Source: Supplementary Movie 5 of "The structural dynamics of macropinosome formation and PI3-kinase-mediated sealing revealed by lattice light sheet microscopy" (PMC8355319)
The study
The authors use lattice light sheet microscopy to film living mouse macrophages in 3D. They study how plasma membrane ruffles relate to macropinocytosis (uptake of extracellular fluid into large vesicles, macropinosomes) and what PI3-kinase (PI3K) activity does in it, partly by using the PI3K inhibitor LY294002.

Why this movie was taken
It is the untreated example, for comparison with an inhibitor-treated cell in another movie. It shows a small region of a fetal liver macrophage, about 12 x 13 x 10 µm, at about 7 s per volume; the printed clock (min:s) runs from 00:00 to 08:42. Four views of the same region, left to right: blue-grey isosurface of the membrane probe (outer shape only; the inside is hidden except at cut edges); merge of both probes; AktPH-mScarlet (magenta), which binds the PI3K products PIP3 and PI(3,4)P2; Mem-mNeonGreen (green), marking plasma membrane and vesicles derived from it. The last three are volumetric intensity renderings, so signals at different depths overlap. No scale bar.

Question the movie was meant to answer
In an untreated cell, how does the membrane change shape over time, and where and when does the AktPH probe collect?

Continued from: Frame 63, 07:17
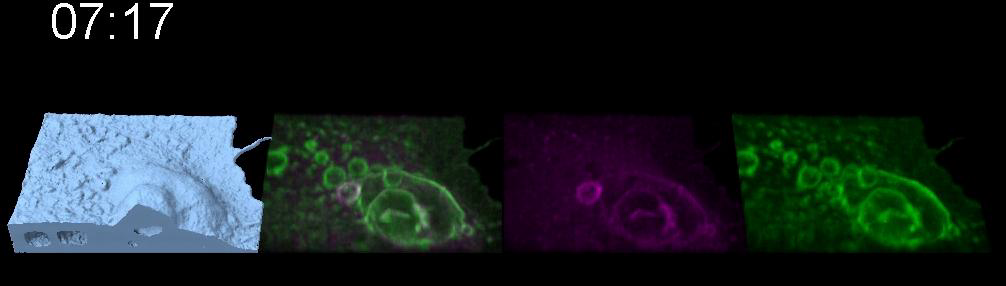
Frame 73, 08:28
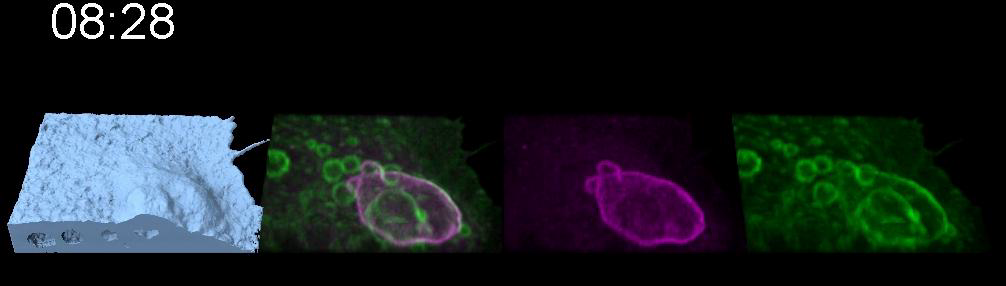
The macrophage now coats one whole large compartment with PI3K products, well after the ruffling that built it. The streak on the pocket's wall fades by 07:31, and the AktPH-rich ring toward the cleft dims by 07:53. AktPH on the oval outline of the old mound holds near twice the cytosolic level until 07:53, then climbs all the way round to about 4.4 times by 08:28. Mem-mNeonGreen shows no matching rise and the surface only smooths, so PIP3 and PI(3,4)P2, rather than extra membrane, probably account for the signal. Its even spread and sharp confinement suggest a compartment separate from the plasma membrane, the pattern the authors read as recruitment after closure.

The inner oval, left by the second pocket, stays AktPH-poor, so it is probably separate membrane, overlapping or enclosed. Two small AktPH-rich rings adjoin the cleft-side end, possibly vesicles fusing with or leaving the compartment.

The Mem-mNeonGreen outline became closed at about 03:31 and has persisted in this place, so the PI3K response trails apparent closure by some four and a half minutes. A second wave of PI3K activity on an already sealed macropinosome fits best, although a narrow pore that shut only around 08:00 cannot be excluded.

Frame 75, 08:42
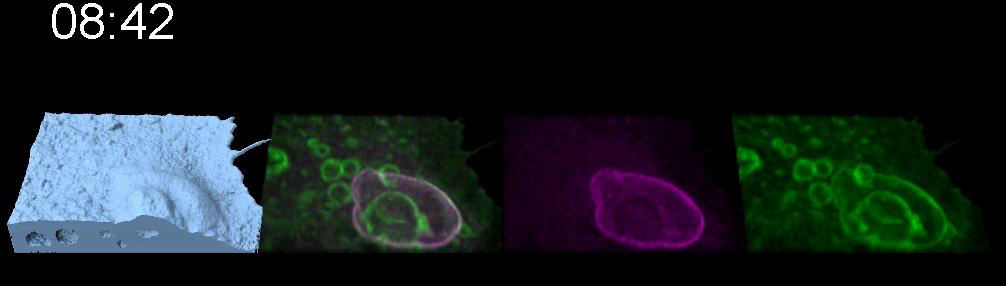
The macrophage appears to merge the two small AktPH-rich compartments into the large one. Over 14 s they flatten into lobes and lose the walls separating them from it, leaving one continuous AktPH outline with a rounded shoulder. Mem-mNeonGreen follows the same shoulder, so their membrane has probably been added by fusion rather than just losing PI3K products. This favours vesicles joining over leaving, though connected lobes rounding up would look similar. The near wall buckles at 08:35 and then smooths, as expected of a soft compartment relaxing.

AktPH still marks the whole outline, but it is already falling, from about 4.4 to 3.6 times the cytosolic level in 14 s, while Mem-mNeonGreen barely changes. The late rise is therefore a transient that has passed its peak, probably because phosphatases now outpace PI3K. The inner oval stays AktPH-poor, as do neighbouring rings, including one overlapping the outline that remains distinct. In this cell, ruffles grew and folded repeatedly with modest AktPH, whereas its strongest whole-compartment enrichment came late, on a compartment whose mouth had looked shut since about 03:31; the moment of membrane fusion itself was never resolved.

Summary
The macrophage raises actin-driven ruffles, bends them into cups and sometimes encloses medium as macropinosomes. At 00:00 AktPH-rich rings lie beneath a ruffle; a companion movie of the same cell shows them filling in about a minute earlier. They lose their AktPH by about 00:42 while Mem-mNeonGreen remains, as expected of young macropinosomes shedding PI3K products. The ruffle rebuilds, rolls nearly shut at 01:10, reopens by 01:17-01:24 and gains inner ridges by 01:45. One side touches down near 02:07, then retracts, so contact does not commit the cell to closure. From 02:49 the sheet roofs over, and at about 03:31 its lip meets the base all round, leaving a bulge whose outline persists. A second ruffle lands beside it at about 05:31. AktPH flares on that pocket's inner wall, peaking at 06:49-06:56. After 07:53 it rises around the whole large compartment, from about 2 to 4.4 times the cytosolic level at 08:28, then begins to fall, while the surface only smooths. Two small AktPH-rich compartments appear to join it by 08:42. Actin and fluid are unlabelled, so protrusive force and sealing are inferred.

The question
Largely answered. Membrane shape is clear: ruffles rise, fold, reopen, collapse and roof over space within seconds to minutes (01:10, 02:00, 03:31). AktPH is present on these ruffles, but mostly modestly and alongside Mem-mNeonGreen, so extra membrane explains much of that signal, and it shows no burst when the large cup's mouth shuts. It collects beyond membrane density in transient streaks or branches beneath the cup (00:49, 02:00), in a flare beyond the cleft (04:07), on the pocket's wall (slightly at 05:31, strongly at 06:49-06:56) and around the whole large compartment (from about 08:00, peak 08:28). The strongest whole-compartment enrichment therefore follows apparent closure by about four and a half minutes, and the authors' legend reads it as recruitment after closure. Elsewhere the order and delay differ: a companion movie, by its legend, shows recruitment about 12 s after closure, and in M-CSF-stimulated macrophages AktPH peaked after ruffle closure, probably before or during cup closure (PMC4310286). One untreated cell cannot show whether PI3K is required.

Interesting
First, bright, branched AktPH structures form beneath the cup, reaching about five times the cytosolic level at 02:00, and break up by 02:21, with little matching Mem-mNeonGreen. They may be PI3K-active tubules or narrow folds, though probe aggregates are possible. Confidence is low to moderate; a binding-dead PH mutant, acute PI3K inhibition and correlative electron microscopy would test this.

Second, AktPH coats the large compartment minutes after its mouth shuts at 03:31. PI3K may act again on a sealed macropinosome, or a narrow pore may long outlast apparent closure. The delay is fairly certain, its cause is not; adding a membrane-impermeant dye at intervals would show when access to the medium ends.

Third, at 08:42 the AktPH-rich outline surrounds or overlaps an AktPH-poor inner oval, and small AktPH-rich compartments appear to join the outline while an AktPH-poor ring stays distinct. The compartment may be nested and fuse preferentially with vesicles of matching lipid state. Confidence is moderate for joining, low for selectivity; optical sections and two-colour fluid pulses would test both.

